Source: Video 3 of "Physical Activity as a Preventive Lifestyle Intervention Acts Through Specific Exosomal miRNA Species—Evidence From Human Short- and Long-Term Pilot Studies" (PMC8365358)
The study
The authors collect serum from young sedentary volunteers before and after a half-year exercise programme, and from seniors who have exercised for 25 years or more. They enrich exosomes (small extracellular vesicles) with a precipitation reagent, check the preparations and profile their microRNAs.

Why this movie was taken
It is part of the checking of the preparations by nanoparticle tracking on a NanoSight NS300. No cells are filmed, only particles in diluted liquid, seen as spots on a dark field. Aliquots were labelled with anti-CD63-FITC or anti-CD81-PE/Cy7, antibodies to vesicle surface proteins, and recorded first in fluorescence mode (labelled particles only), then in light scatter mode (all particles). The file has no caption or label, so which antibody and which mode it shows is unsure. Single greyscale panel, 640 by 480 pixels, 240 frames. The methods state 60 s captures and syringe-pump injection; the frame interval of this file and the scale are not given.

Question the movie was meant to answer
Are particles detectable in the preparation in this imaging mode, and how many are there and how do they move?

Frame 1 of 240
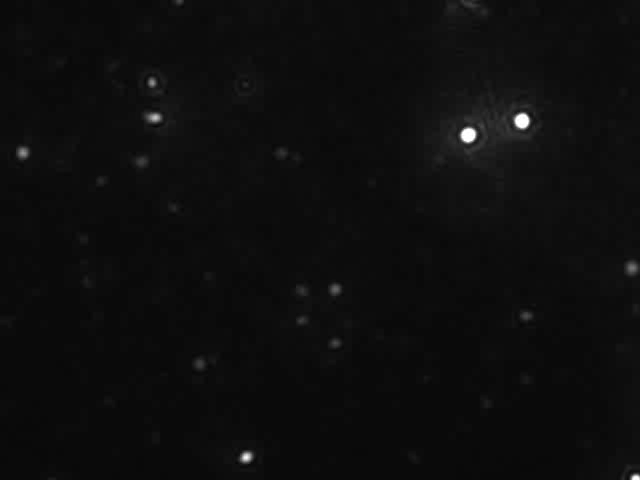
The preparation holds nanoscale particles from human serum, suspended in diluted liquid, and they are detectable from the first frame. Cells release exosomes when multivesicular bodies fuse with the plasma membrane; the vesicles carry microRNAs and often display the tetraspanins CD63 and CD81, which the antibodies target. Precipitation is not selective, however: from serum it also brings down proteins and some free microRNA [PMC7457927], and lipoproteins are a likely passenger.

The population looks sparse and very uneven: roughly 25 to 30 particles are visible, mostly faint, with a few brighter ones, two of them clearly saturated and another saturated where the corner of the field cuts it off. If this is light scatter, where signal rises steeply with size, the brightest are probably large vesicles or aggregates; if it is fluorescence, they could instead carry more antibody, or be antibody clumps. The spots are far larger than the particles because of diffraction, and those with rings probably lie out of focus, so spot width does not report vesicle size. The well-separated particles suit individual tracking.

The recording will probe their motion. Water molecules jostle each particle, smaller ones diffusing faster, so random steps give a hydrodynamic size once any shared drift from pump flow is removed. A single frame shows neither motion nor which particles are exosomes.

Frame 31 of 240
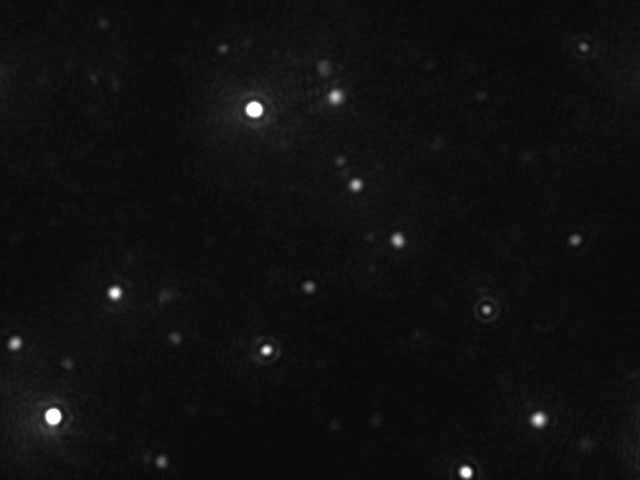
A shared current, probably from the syringe pump, now carries the serum particles past the detector, with Brownian motion on top. Nearly all head the same way, by roughly a quarter to a third of the field width, so particles leave downstream while others enter upstream, and the population stays sparse. Neighbours do not keep formation: the two brightest wander closer and farther apart, as independent thermal jostling would produce.

The two brightest particles cast interference fringes between them, which requires coherent scattered laser light. That favours light scatter mode, so the particles counted probably include lipoproteins and aggregates, whatever their CD63 or CD81.

One of that pair then dims over a few frames. Another particle, bright at the start, fades to a faint spot within about five frames, drifts faintly for a dozen more, then saturates from one frame to the next and stays so. Movement in depth could contribute, but so abrupt a return also suits a particle turning in the beam, or interference. My earlier link between brightness and size was therefore too simple, since one particle can pass through the whole range; step-by-step diffusion is the better size measure.

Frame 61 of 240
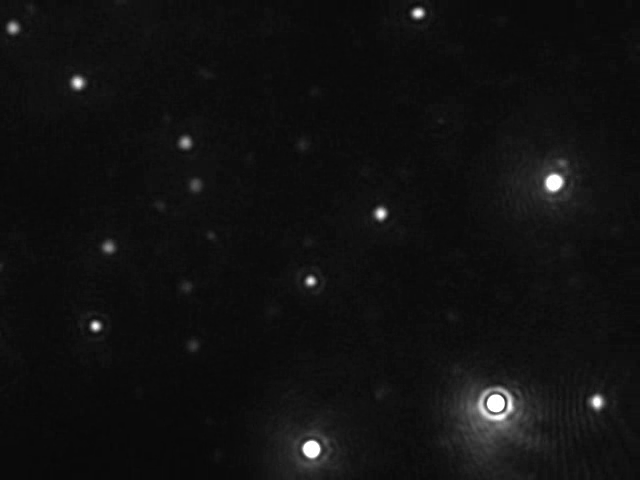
The flow keeps replacing the serum particles in view at about the same pace as before: the brightest one of the previous frame moves roughly a quarter of the field downstream. At this rate the whole field would turn over in a little more than 100 frames, so the recording samples many particles. Individual paths still jitter and spacings shift, as Brownian motion would produce.

Three strongly scattering particles now dominate; two entered from upstream. The most intense, probably a large vesicle or aggregate, casts fringes toward a neighbour, strengthening the case for light scatter mode. Its rings weaken and return, while the formerly brightest particle dims as it drifts. Movement in depth probably explains both, though uneven illumination or a tumbling, irregular aggregate could contribute.

This bears on counting: particles fading out of view shorten tracks, and large scatterers' halos may hide weaker, exosome-sized ones. About 20 particles are clear now, a modest drop from the start that probably reflects chance turnover, not loss from the sample.

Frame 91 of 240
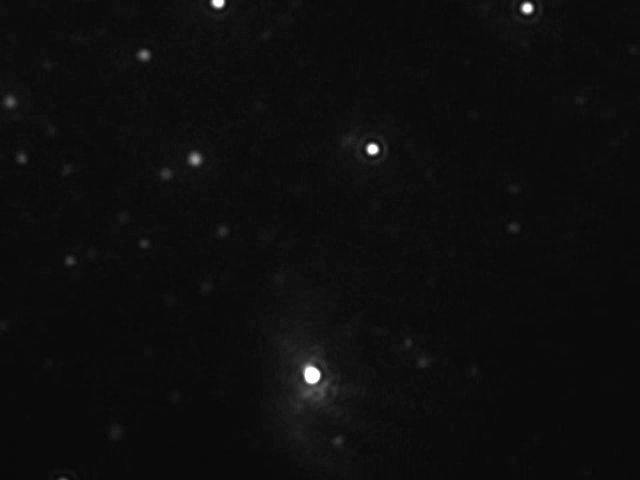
The current still carries the serum particles downstream, by a little under a third of the field, with a slight shared sideways drift and independent jitter on top. What stands out is that individual particles scatter very unevenly over time. The most intense one loses its halo, falls to a faint spot midway, then saturates again. Two other bright ones also fade and recover, while another stays saturated through most of this and dims only later, so a general drop in laser power is unlikely.

Because the fading reverses, it is not bleaching or breakup. Depth may contribute, but I leaned on it too heavily earlier: the dimmed spots stay fairly compact. Tumbling of irregular aggregates, interference with a close neighbour or a patchy beam could all contribute. The brightest particle has a faint companion while dim and a lobed halo afterwards, which would suit a clump or close pair.

About 20 particles remain discernible, mostly faint. A momentary count can therefore miss even strong scatterers.

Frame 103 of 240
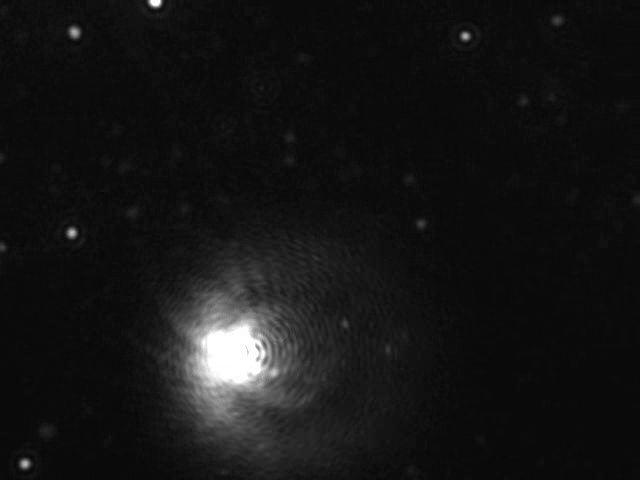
The current carries the serum particles downstream at about the same pace, but one scatterer now dominates. The brightest particle of the previous frame first shrinks to a compact spot, regains its halo over several frames, then flares abruptly at the end into a lopsided glare with dense fringes. Its rings and neighbours' flickering point to coherent laser scatter rather than antibody fluorescence.

A large, irregular aggregate turning in the beam is the likeliest cause, though a local bright patch of beam or a second scatterer alongside could contribute. The whole laser did not brighten: the saturated particle near mid-field fades to a faint spot meanwhile. A faint one upstream of the exit edge flashes, fades and returns, so intermittent scattering is widespread.

No growth or clumping is needed to explain this. For counting, the glare can hide vesicle-sized particles, although two faint spots still show through its edge, and broken tracks could count one particle twice.

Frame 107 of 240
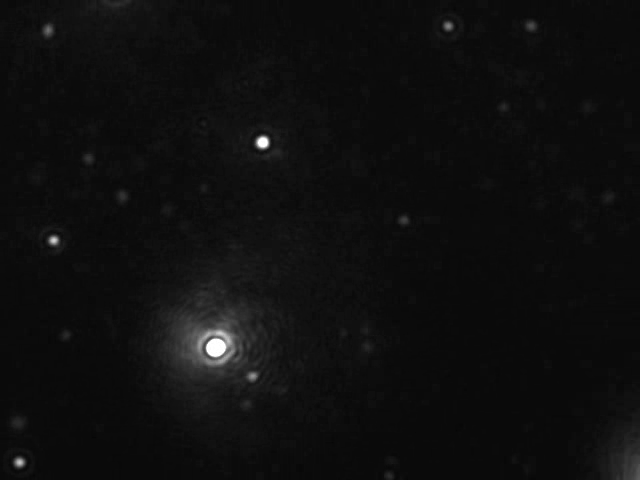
The dominant scatterer loses most of its glare, with the sharpest drop between one frame and the next, leaving a saturated round core, a bright ring and a weak downstream halo. It is still present and drifting with the flow, so the change is in how much light it sends to the detector, not evidence that it broke up. Turning of a large, irregular aggregate or passage out of a bright beam patch both remain possible; the round core is a diffraction pattern, so says little about shape.

A separate particle beside it, previously in the glare, is now clear, showing how a large scatterer can hide weaker ones. Meanwhile the mid-field particle that had faded to a faint spot flares within one frame and is saturated again in the next. It can be followed throughout, so its loss was a change in scattering, and its recovery as the aggregate dims rules against a uniform laser change.

Most particles advance downstream but by unequal steps, one near the exit barely moving, as Brownian jitter on flow would give. A diffuse glow growing at the upstream corner probably marks another large scatterer arriving.

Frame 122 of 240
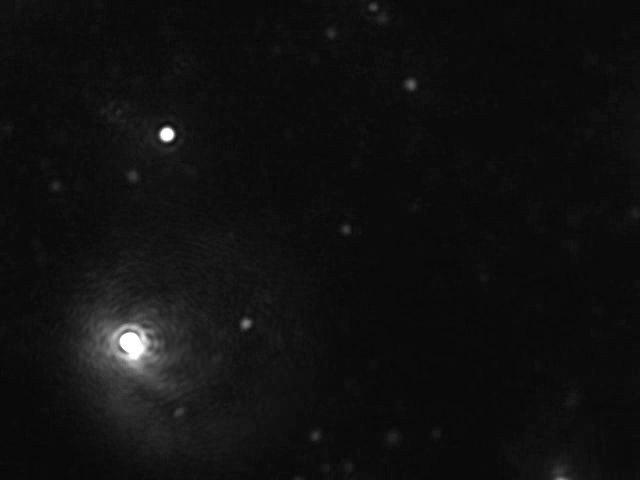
The dominant scatterer is probably a large, irregular aggregate tumbling as it drifts. Its saturated core alternates between round and elongated, its long axis tilts one way and later the other, and its glare collapses, flares into a downstream lobe, weakens, then returns with a short extra lobe. The other saturated particle dims for a few frames early on but stays almost round under the same optics, so defocus or aberration alone is unlikely. I said the core says little about shape; its changing elongation now favours an uneven or multi-part scatterer, though a close neighbour could contribute.

Its motion points to large size independently of brightness. Where its core is round enough to locate, its steps along the flow scatter by only about 0.2% of the field per frame, about half the spread of the other saturated particle, as slower diffusion in the same liquid would give.

The diffuse glow at the upstream corner swells, nearly vanishes, then returns with a bright core at the side edge, so a second strong scatterer flickers too. Such objects are more likely aggregates than single exosomes, but scatter cannot identify them.

The flow carries both saturated particles about a seventh of the field downstream, a faint one only about a tenth, which Brownian motion could explain.

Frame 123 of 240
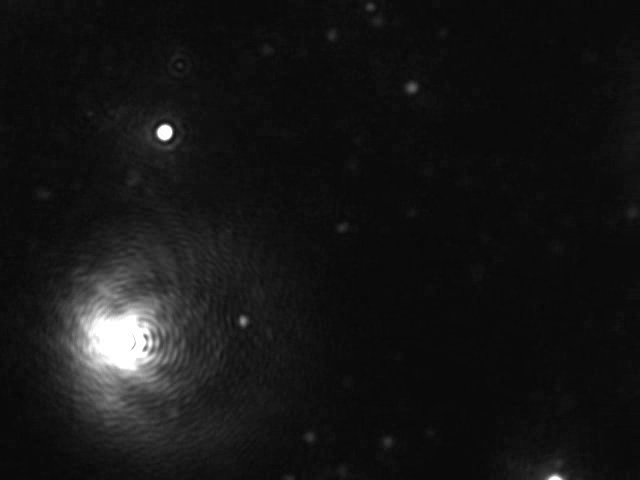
The dominant scatterer flares again within a single frame, from an elongated core to a broad, saturated glare weighted downstream, while hardly changing position. The object need not grow or gain material: an aggregate comparable to or larger than the laser wavelength sends light into narrow lobes, so a small turn could swing one into the objective. That suits the repeated, abrupt flares, although a beam patch or close neighbour remains possible. The other saturated particle stays steady and round, so the whole laser did not brighten.

The glare now hides a faint particle visible nearby one frame earlier, while another on its upstream side remains trackable. The second large scatterer moves slightly farther into view.

Over one frame, Brownian steps rival the drift: both saturated particles move slightly downstream, two fainter ones shift slightly upstream, and one near the exit appears to take a much longer downstream step. Single steps cannot give size; many must be averaged along each track.

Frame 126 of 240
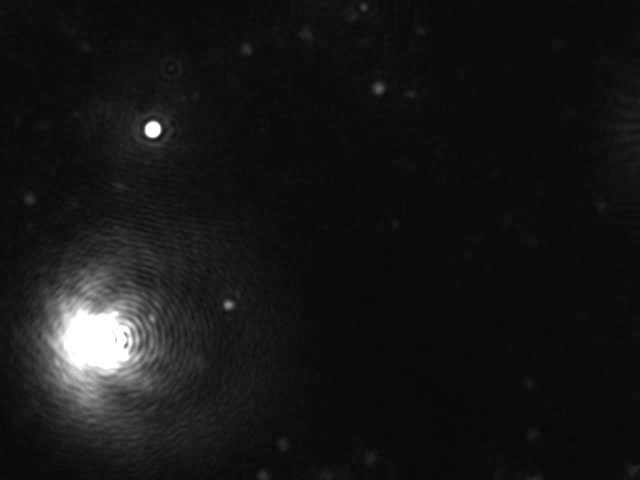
The dominant scatterer collapses and flares again, at a frame-scale pace that suits an uneven aggregate turning in the beam. Its glare shrinks within one frame to a round core with a bright ring, returns in the next and ends broader than before, while its neighbour stays saturated and round. The faint particle on its flank, hidden at frame 123, reappears during the collapse and is lost again under the returning glare, which supports masking rather than removal. A different faint particle on the upstream side also becomes visible with the collapse and stays discernible through the rings.

Fine fringes now spread between the two saturated particles, as coherent light scattered by both would produce. The second large scatterer disappears from the side edge in the last frame, having either slipped out of view or dimmed. A striped glow on the upstream edge probably comes from another large object still outside the field.

The current continues, but visible particles advance unequally: the saturated neighbour moves less than half as far as some fainter ones. Faster diffusion of smaller particles could contribute.

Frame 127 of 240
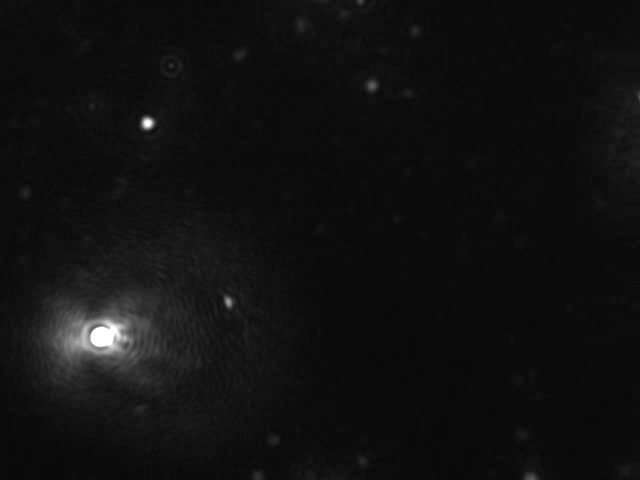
The dominant scatterer again sends far less light to the detector after one frame, its broad glare giving way to a round saturated core, a ring and weaker lobes on either side. Another small turn of a large, irregular aggregate is the likeliest cause, and reversals this quick argue against breakup or dissolution. Its neighbour, steady and round through the recent flares, now shrinks and loses its rings, and the fine fringes between the two nearly vanish, as expected when both contribute less coherent light. Other particles hold their signal or strengthen slightly, so a laser-wide drop is unlikely.

The two faint particles beside the aggregate respond differently. The one on its flank shows again once the glare recedes, as masking predicts, but the one seen through the rings is no longer distinct, so masking alone does not explain its visibility; depth or interference may contribute. At the upstream edge a bright sliver appears within the glow, suggesting a large scatterer just entering.

Most particles step downstream with a shared sideways component, but unequally, and a ringed, probably defocused one barely moves.

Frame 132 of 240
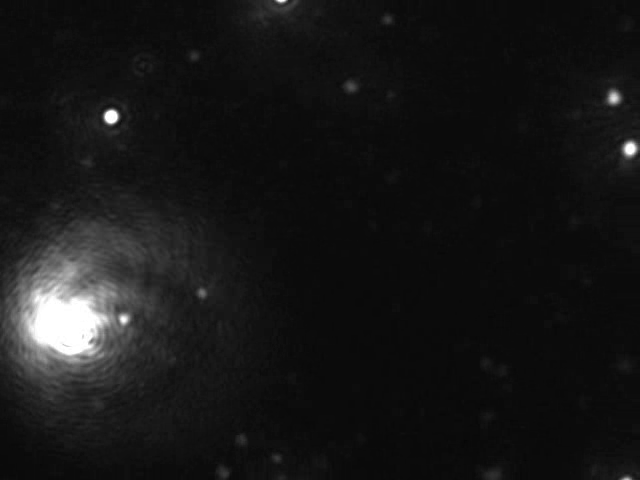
The current keeps delivering fresh serum particles while it carries those in view downstream by about a twentieth of the field. Two strong scatterers enter upstream, one after the other, and the striped glow there fades as they arrive, so it probably came from objects just outside the field. The second large scatterer also returns for a few frames, saturating at the side edge where drift would have brought it, then slips away again; its earlier loss was a change of position or scattering, not disappearance.

The dominant scatterer's lobe swings from its downstream side to the flank, then the object flares within one frame into the broadest glare of this stretch. That suits a large, irregular aggregate turning. The faint particle beside it reappears early and even brightens during the flare, so coherent interference probably adds to masking.

The other saturated particle fades sharply for one frame, then recovers, yet stays round. It is therefore not the steady reference I used earlier, and its flicker need not involve visible asymmetry.

It now moves as far as most fainter particles. Its earlier lag was thus probably chance Brownian steps, not evidence of larger size.

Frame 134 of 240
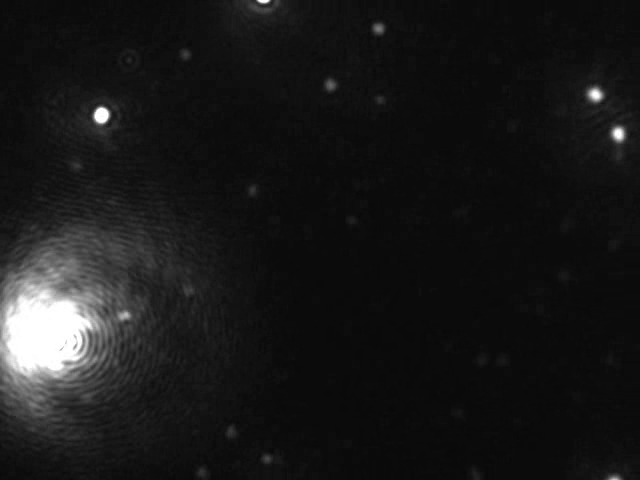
The dominant scatterer keeps sending out very uneven light as the flow carries it toward the exit. Its glare contracts for one frame to a smaller core with a sharp crescent on the upstream side, then spreads wider than before, weighted downstream and now cut off by the field's edge. A large, irregular aggregate turning in coherent light would still explain this.

The faint particle beside it stays bright through the contraction, then dims and distorts as fringes sweep over it, and the one farther upstream fades too. Last time the nearer one brightened during a flare, so the effect has no fixed sign, as phase-dependent interference would give.

That particle steps slightly upstream and back, with no net drift, while most others advance 1–3% of the field. Brownian steps could cancel the flow briefly, though fringes make its centre uncertain. The two new strong scatterers move closer together with fringes between them; this is no evidence of binding. A faint mid-field particle becomes visible, probably by entering the focal depth.

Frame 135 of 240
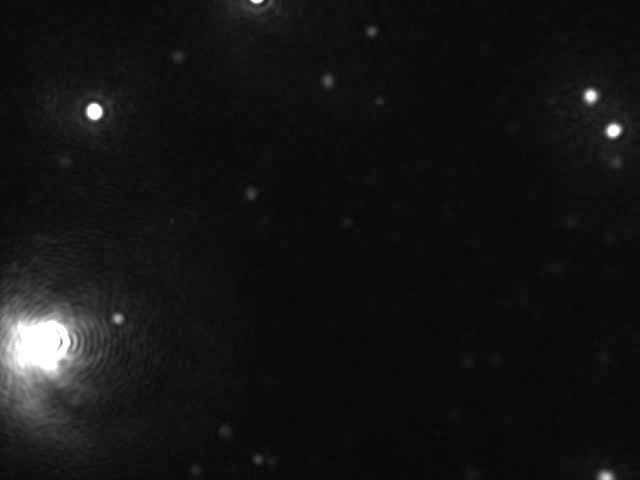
The dominant scatterer again directs less light at the detector: its broad glare withdraws from one flank within a frame, leaving a smaller saturated core and a lobe on the opposite flank. A large, irregular aggregate turning in the beam would still do this, while the other saturated particle stays round and bright.

As the fringes weaken, the particle beside it regains a compact round spot, so its earlier distortion was optical. It now steps downstream by about 1% of the field, close to the typical step, so its earlier stall says little about size. The faint particle farther upstream disappears although the glare has receded; it may have left focus, or coherent mixing with the glare had made it visible.

Most particles advance up to 2% of the field, but sideways steps go both ways and nearly cancel. This points to Brownian motion, since a shared current would push them one way. Another strong scatterer moves farther into view at the upstream corner.

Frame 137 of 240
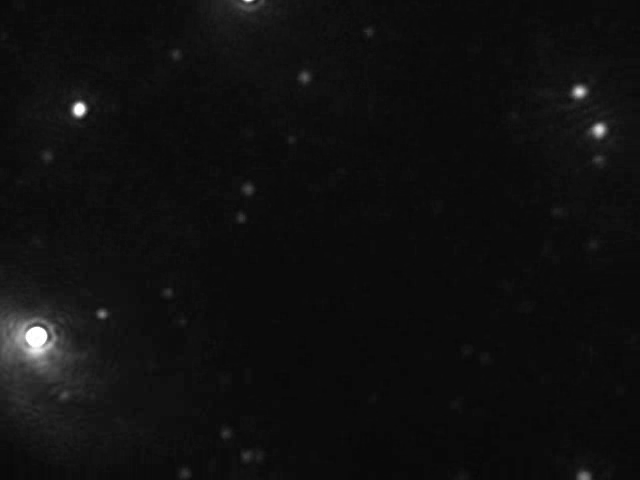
The dominant scatterer again changes how it directs light. Its lobe moves from the downstream side to the flank, then one frame later the glare collapses to a round core and ring, as a large, irregular aggregate turning in the beam would produce. The particle beside it distorts, then becomes compact again, while another faint one on the flank stands out as the glare recedes.

A faint particle farther upstream, probably the one that vanished, reappears and stays visible after the collapse. That weakens my suggestion that mixing with the glare made it visible and favours movement in depth. Away from the glare, two faint mid-field particles disappear while another becomes clear nearby, so depth turnover also alters a momentary count.

Downstream steps over two frames range from under 0.5% to about 3.5% of the field, a spread Brownian motion could explain. The two strong upstream scatterers separate, then draw closer again, as independently moving particles would, and both dim.

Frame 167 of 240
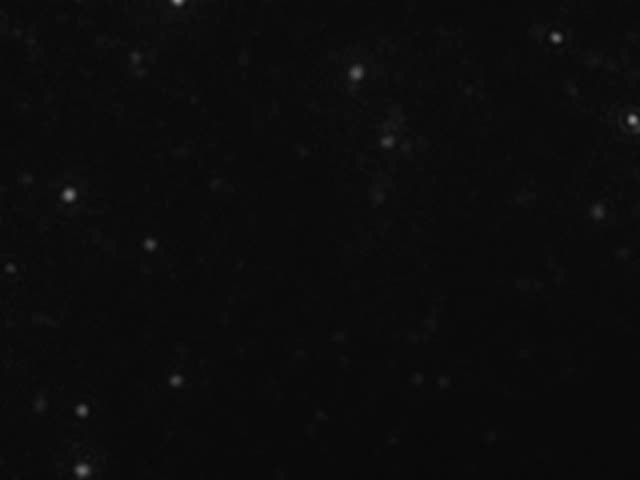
The current has removed the dominant scatterer, probably the large aggregate, over the exit edge, taking its glare with it. As its core leaves, concentric fringes still spread into the field, then fade to a weak glow and vanish. This supports the earlier reading that striped glow near an edge comes from an object just outside. Its saturated neighbour dims and exits too, so the brightest signals are lost by transport, not by dissolution.

A faint particle upstream of the aggregate brightens, weakens and nearly reaches the exit, advancing about a quarter of the field. The leading member of the strong upstream pair advances about a third, briefly looks elongated and dims late. Other particles keep their signal, so the laser did not simply weaken. Its companion had faded early, together with their shared fringes.

Brownian motion can account for such unequal travel: random steps of the size seen here spread individual paths by about 3% of the field over 30 frames, so depth-dependent flow is possible but not needed. Fresh particles replace those lost, leaving a more even population with many very faint spots, and easier tracking where the glare was.

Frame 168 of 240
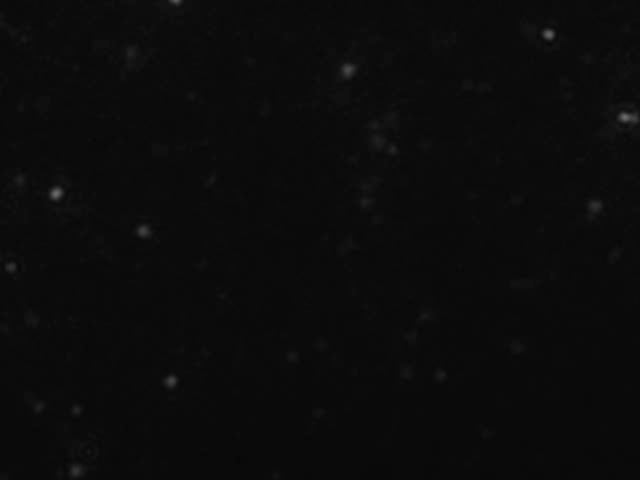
The serum particles take another small Brownian-plus-flow step, and no large scatterer dominates now that the aggregate has gone. Most clear particles move downstream by about 1–2% of the field, many with a slight shared sideways component. One mid-depth particle steps sideways almost twice as far as downstream, while a ringed one near the exit barely moves. That scatter is what thermal jostling gives over a single frame, so no size can be read from it yet.

Near the exit, one compact particle drops from clear to faint within the frame while its neighbours keep most of their signal. Flicker therefore is not restricted to huge aggregates: turning, interference or a small move in depth could each cause it. At the upstream edge, a ringed scatterer now has a bright companion pressed against it, probably a second particle just entering, though one object with two scattering lobes would look similar. Closeness alone does not show binding.

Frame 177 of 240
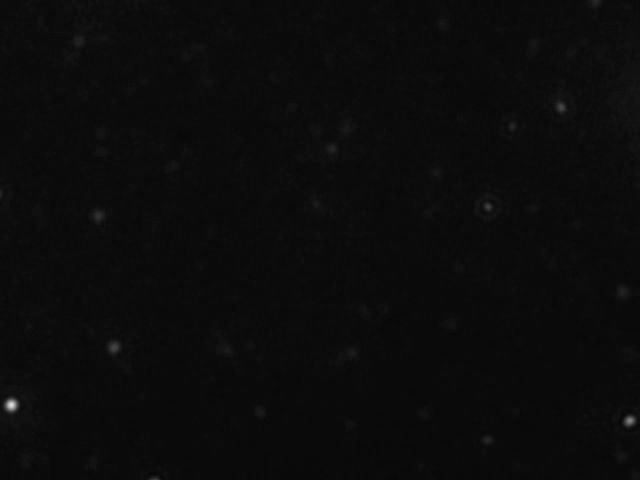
The touching pair at the upstream edge behaves partly like a two-part particle, perhaps a small aggregate. Its cores stay close while drifting roughly a tenth of the field: they lie along the flow, merge into one elongated spot for a few frames, then separate again across the flow, as a turning pair would. A faint third particle then closes in beside them, and one core stretches into an arc and fades, leaving a single, slightly elongated spot. That mixing of nearby light weakens the case, so independent neighbours or shifting interference remain possible.

Brightness elsewhere changes in both directions. Near the exit, a compact particle that is dim at first becomes the brightest in view within two frames and stays bright, though flickering and never saturated. A bright particle farther upstream fades to near background over two, and a ringed one appears mid-stream without crossing an edge, probably by moving in depth or scattering more light.

The current carries clear particles about 7–10% downstream, with uneven sideways motion. A fringed upstream glow brightens, then weakens, suggesting another large scatterer outside the field.

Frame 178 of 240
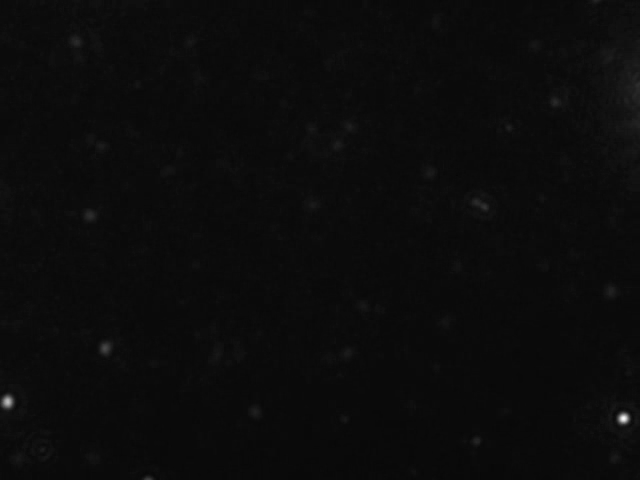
The ringed mid-stream particle now scatters from two touching cores, enclosed by one elongated ring, although it was a single round spot one frame ago. The pair's midpoint shifts downstream by only about 1% of the field, so this is the same object or site. A two-part aggregate that had been end-on to the detector and has turned sideways would look like this, as may have happened with the edge pair. However, one core lies almost where the particle was a frame ago and the other ahead of it, so a single particle caught at two points of a quick Brownian step fits as well. A coherent dip across one particle, or a second particle alongside, could too; one frame is no evidence of breakup.

Brightening elsewhere is not shared. The compact scatterer near the upstream edge brightens almost to saturation and gains a dark ring, while the one leaving at the exit changes little. A faint ringed spot appears near the exit without crossing an edge, probably by entering the imaged depth. The upstream glow strengthens again, which suits a large, flickering scatterer outside the field.

Most particles move about 0.5–2% downstream, with small sideways steps in both directions.

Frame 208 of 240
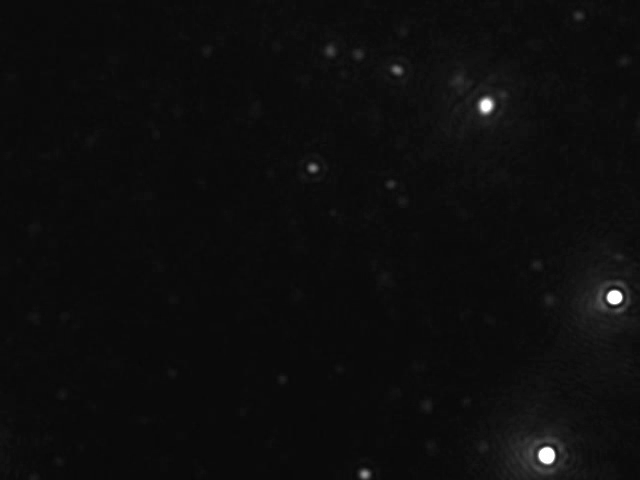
The two-core particle of frame 178 is a single round ringed spot again one frame later. Flickering but followable, it reaches mid-field as a compact ringed particle, so the double core was transient and is weak evidence of a two-part structure.

The current also delivers the large scatterer that the upstream glow had hinted at: within five frames its saturated core crosses the edge where the glow lay, and a second one follows. The pair drifts a little over a fifth of the field together, keeping about 5–7% of the field width apart, as neighbours in the same flow can; this is not evidence of binding. The leader dims, flares with fringes toward its partner, then fades to a smudge while the follower stays saturated, so tumbling, interference or depth outweigh any shared laser change. Likewise, the compact saturated scatterer flickers down to a faint spot as it drifts.

A third large scatterer enters upstream. A fourth, which had drifted in as a modest, flickering spot, saturates with a halo within one frame, so even a strong scatterer can pass as a weak one. Another saturated particle crosses the side edge near the exit and leaves. Clustered arrivals like these make brief counts unrepresentative.

